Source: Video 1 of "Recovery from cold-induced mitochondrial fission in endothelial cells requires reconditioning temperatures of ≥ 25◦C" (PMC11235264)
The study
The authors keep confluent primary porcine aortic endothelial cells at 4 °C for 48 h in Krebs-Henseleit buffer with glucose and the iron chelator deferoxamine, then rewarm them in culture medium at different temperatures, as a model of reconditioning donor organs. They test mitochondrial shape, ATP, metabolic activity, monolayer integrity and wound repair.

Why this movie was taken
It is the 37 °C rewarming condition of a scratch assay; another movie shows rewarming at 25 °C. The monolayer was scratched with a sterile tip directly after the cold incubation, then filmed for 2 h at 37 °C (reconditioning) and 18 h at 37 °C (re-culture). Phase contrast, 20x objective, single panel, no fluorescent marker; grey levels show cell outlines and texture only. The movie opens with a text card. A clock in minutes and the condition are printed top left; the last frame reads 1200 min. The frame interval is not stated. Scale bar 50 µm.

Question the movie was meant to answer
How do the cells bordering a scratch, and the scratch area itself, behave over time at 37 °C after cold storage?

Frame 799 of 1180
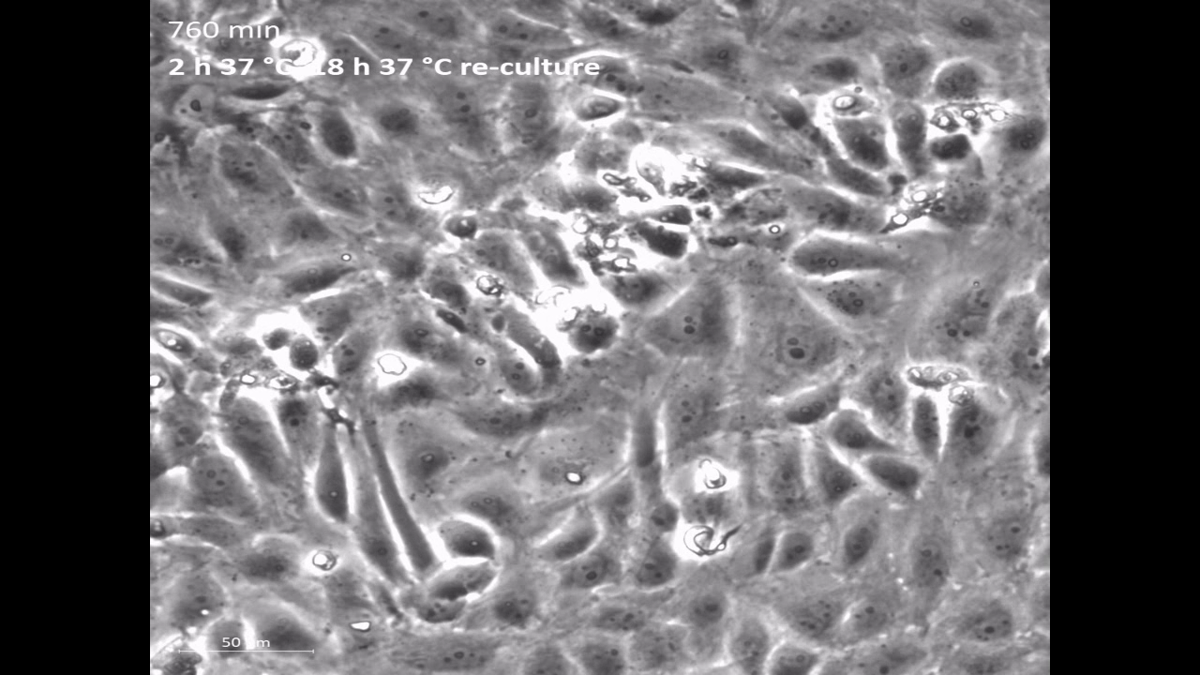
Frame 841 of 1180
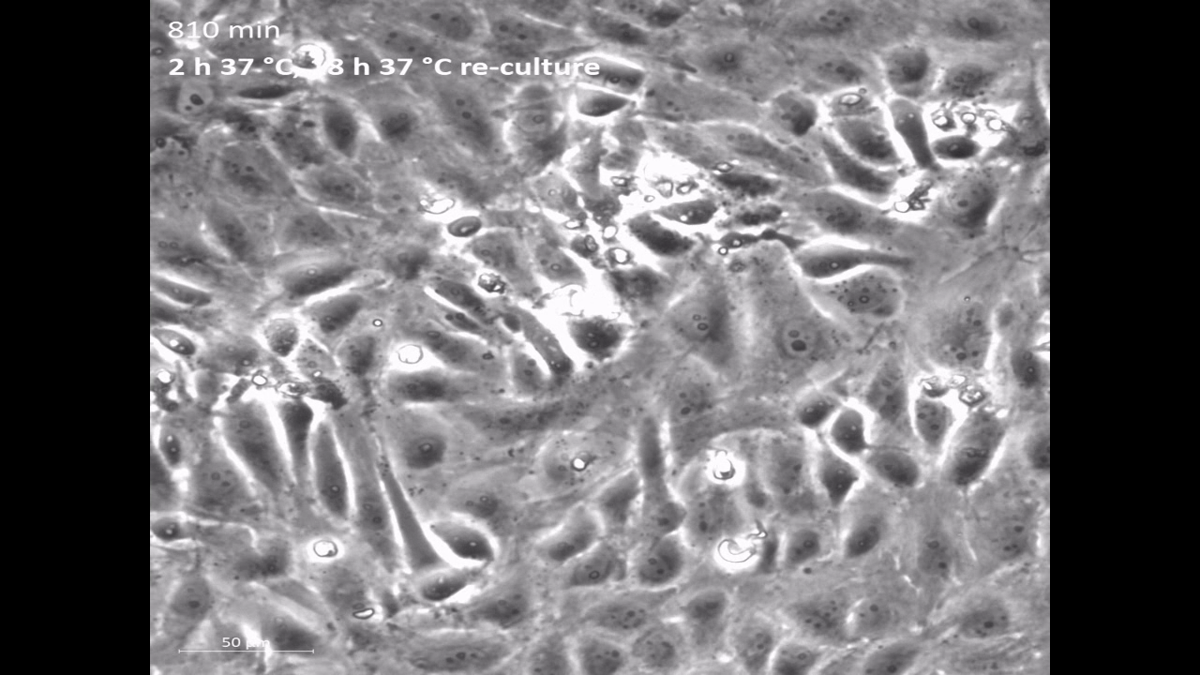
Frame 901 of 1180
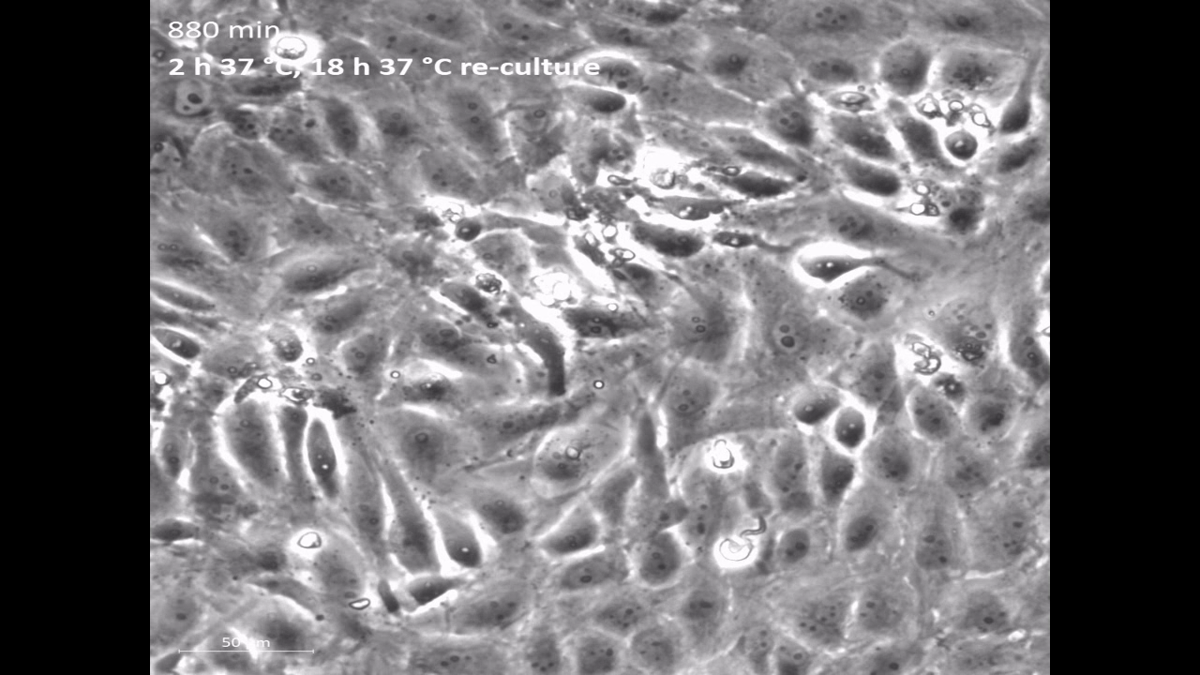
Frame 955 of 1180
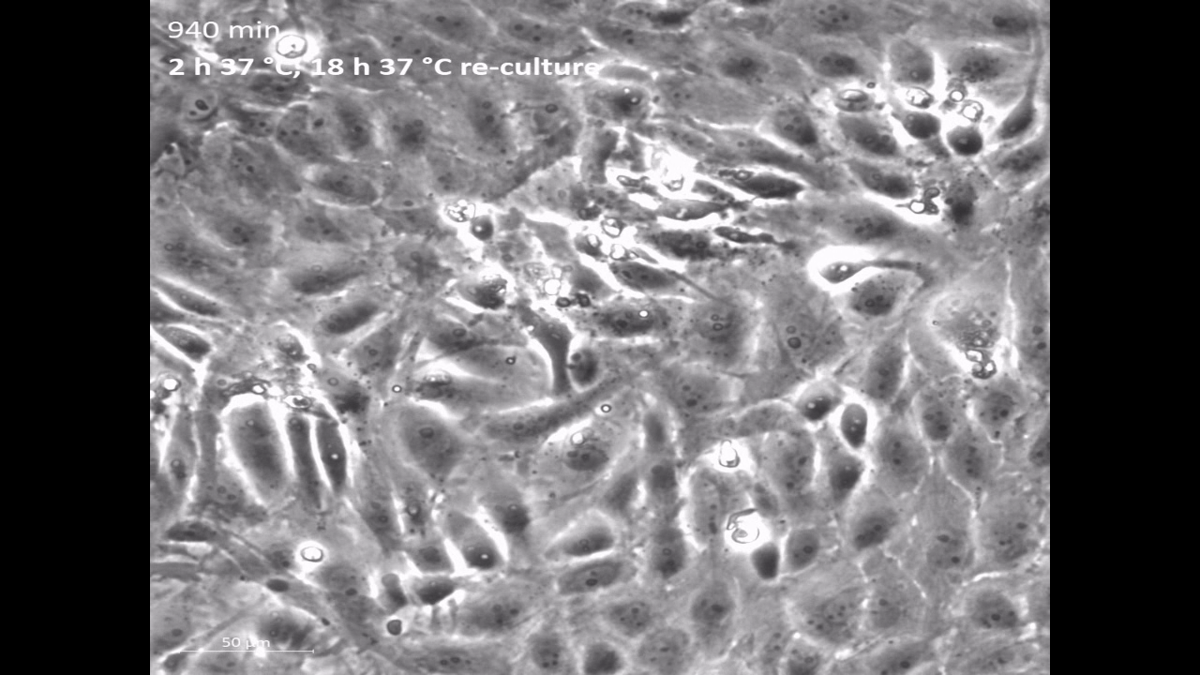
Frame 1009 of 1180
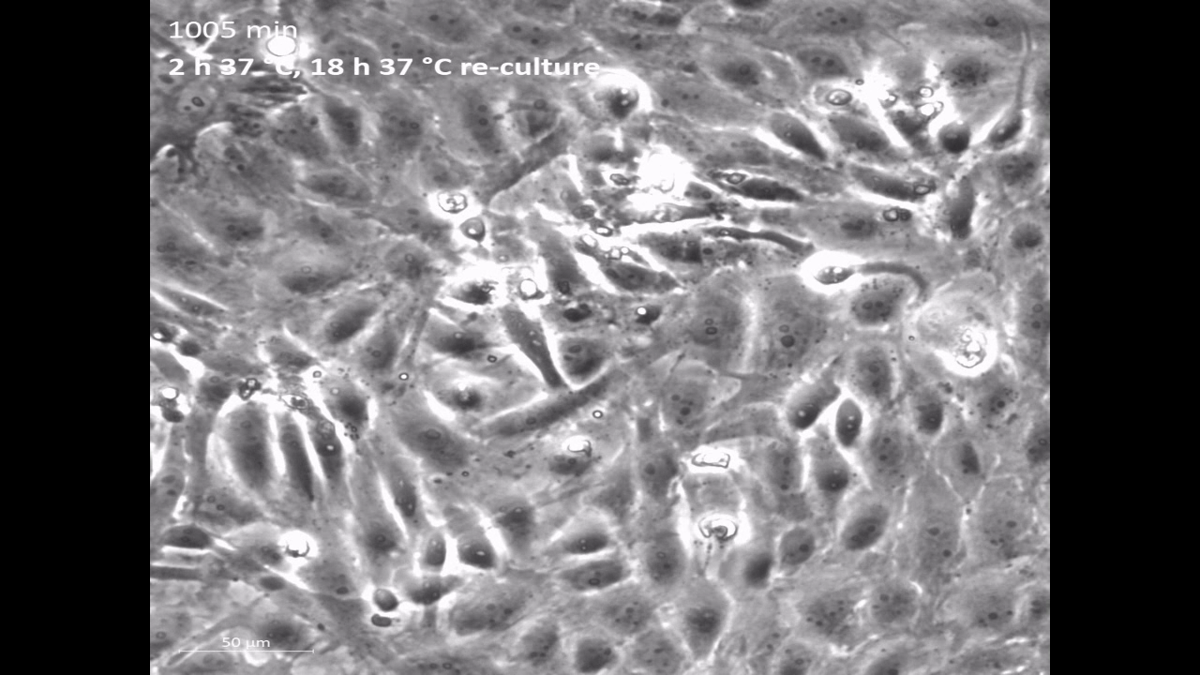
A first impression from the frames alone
Stuck debris becomes a long-lived focus on which contracted cells converge. From about 760-845 min, three or so spindle cells beside the remnants narrow, gain bright edges and point their ends at the same debris. The fan stays almost in place until 1200 min, while cells elsewhere move and divide. Around 1110-1135 min, spindle cells also converge on a dead piece at the lower border. The notes treat debris as something bypassed or carried. Here it seems to mark points that organise tension, perhaps because torn matrix, retraction fibres or shared adhesions anchor the cells there. The arrangement is seen; the anchoring role is inferred.

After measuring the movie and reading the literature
Parallel cells persist beside one debris strip
Beside one stuck strip of scratch debris a few cells stay lined up for hours, but they point at it no more than chance, and cells near debris in general are no more stable than cells far from it.

Two tests the claim needs came out against it. Cells do not point at the debris (0 of 2 claimed sites), and debris does not generally stabilise its surroundings (0 of 71 piece-by-interval tests in the most stable tenth). A third, force and adhesion at the debris, cannot be run on phase-contrast images.

What is seen is one array. After the scratch closes, a granular strip remains where the upper border was, staying within about 10 um. From about 760-810 min three to five long cells hang below it, side by side and edged in white, until the end. From 1005 to 1200 min these patches are among the most stable in the field (0.87-0.90; median 0.51), but from frame 901 to 1009 they are not.

The long axes first meet below the cells, away from the strip, and are later nearly parallel, so their intersection jumps about. Scores for pointing at the strip or its bright particle lie between the 42nd and 91st percentile of ordinary gaps; a synthetic fan scores 1.00. One map frame, 1121, reached the 98th percentile and favours the first reader; neighbouring measured frames do not. At the lower border the V is visible, but its tip lies about 20 um below the dead piece. Over all debris, alignment is at null in both movies. In the main movie cells near debris are less stable than cells far away.

In the 25 C movie wedge cells ring one shrinking piece by eye, without a consistent score, and a curved array forms with no obvious large piece at its focus. Unscratched sheets in Fig. 4 contain similar groups.

The simplest account is parallel packing of cells that entered the wound together, beside a fixed strip. The cause is untested: cell number rises, but shape and width hardly change in this movie, so crowding is not shown. Pinning by this one strip remains possible.

The paper's text and Fig. 5 cover scratch area, ruffles and times up to 8 h in pictures, not this array. The nearest paper opened describes substrate-bound remnants of apoptotic cells; what is left as new is one late-stable row at one strip, which is little.

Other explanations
1. Debris as an anchor that organises tension (first reader), about 5%. For: cell tips touch the strip, late stability at 1 strip. Against: 0 of 2 sites converge, null over all debris, no general stability. Force, adhesion and phospho-myosin were never measured: untested.
2. Passive pinning of abutting cells by a fixed remnant, about 12%. For: 1 strip, late stability; two of its four detected pieces scored 0.68 and 0.73 against a field p75 of 0.69. Against: 0 of 71 piece-by-interval tests in the main movie have surroundings above the field p90, and near-debris patches are LESS stable than far ones (0.58 v 0.72; 0.57 v 0.73; 0.53 v 0.57).
3. Neighbours engulfing or extruding a dying cell, about 8%; fits the shrinking Video_2 piece by eye, not the strip, which stays for about 15 h.
4. Optical or encoding artefact, about 5%. Halos may exaggerate narrowing; repeated stills were removed; stage jitter (median 2.8 px) is far below the pattern.

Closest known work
Nearest opened: PMC12528690 (passages): apoptotic cells, HUVECs included, leave remnants tightly anchored to the substrate that neighbours clear. Same: dead-cell material fixed to the dish. Differs: apoptosis, not a scratch; no neighbour alignment in the passages read. Left as new: only one late-stable row of cells under one scratch remnant.
PMC10372565 (passages): fibroblasts on ridges take up +1 defect patterns. Same: elongated cells arranged round a point. Differs: imposed by ridges, no debris.
PMC7810754 (passages): neighbours use lamellipodia and purse-string around an apoptotic cell. Differs: active extrusion, no persistent remnant.
PMC4268690 (passages): divisions in endothelial sheets set up vortex flows, and tissue flows are said to orient cells. Same: a debris-free source of cell order in endothelium. Differs: no debris or wound remnant.
Eight searches, titles and abstracts of open papers only, found no report of scratch debris setting cell axes.

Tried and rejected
Radial alignment around all detected debris, both movies, eight time windows: null; strongest window main 520-640 (0.17; 6% of null values as high) precedes the claimed fan. Convergence map, nine frames: frame 1121 favours the first reader (strip 98th percentile; top 5% points 47 v 59 px from debris), 1175 gives 83rd and 84 v 60 px, 841 and 901 not scorable at the strip, the rest 6th-76th. Stability around debris, three intervals in each movie: 0 of 71 (main) and 0 of 64 (Video_2) piece-by-interval tests above field p90; pieces recur between intervals, so these are not independent, and debris that itself moves or changes lowers nearby correlations. The detector also picks up halos, more in Video_2, which could dilute a weak effect. First hand-placed Video_2 positions were off and redone. Segmentation misses or merges fan cells; scores rest on 4-9 cells. Not runnable: traction, adhesion or myosin imaging, washed scratches, the other replicates.

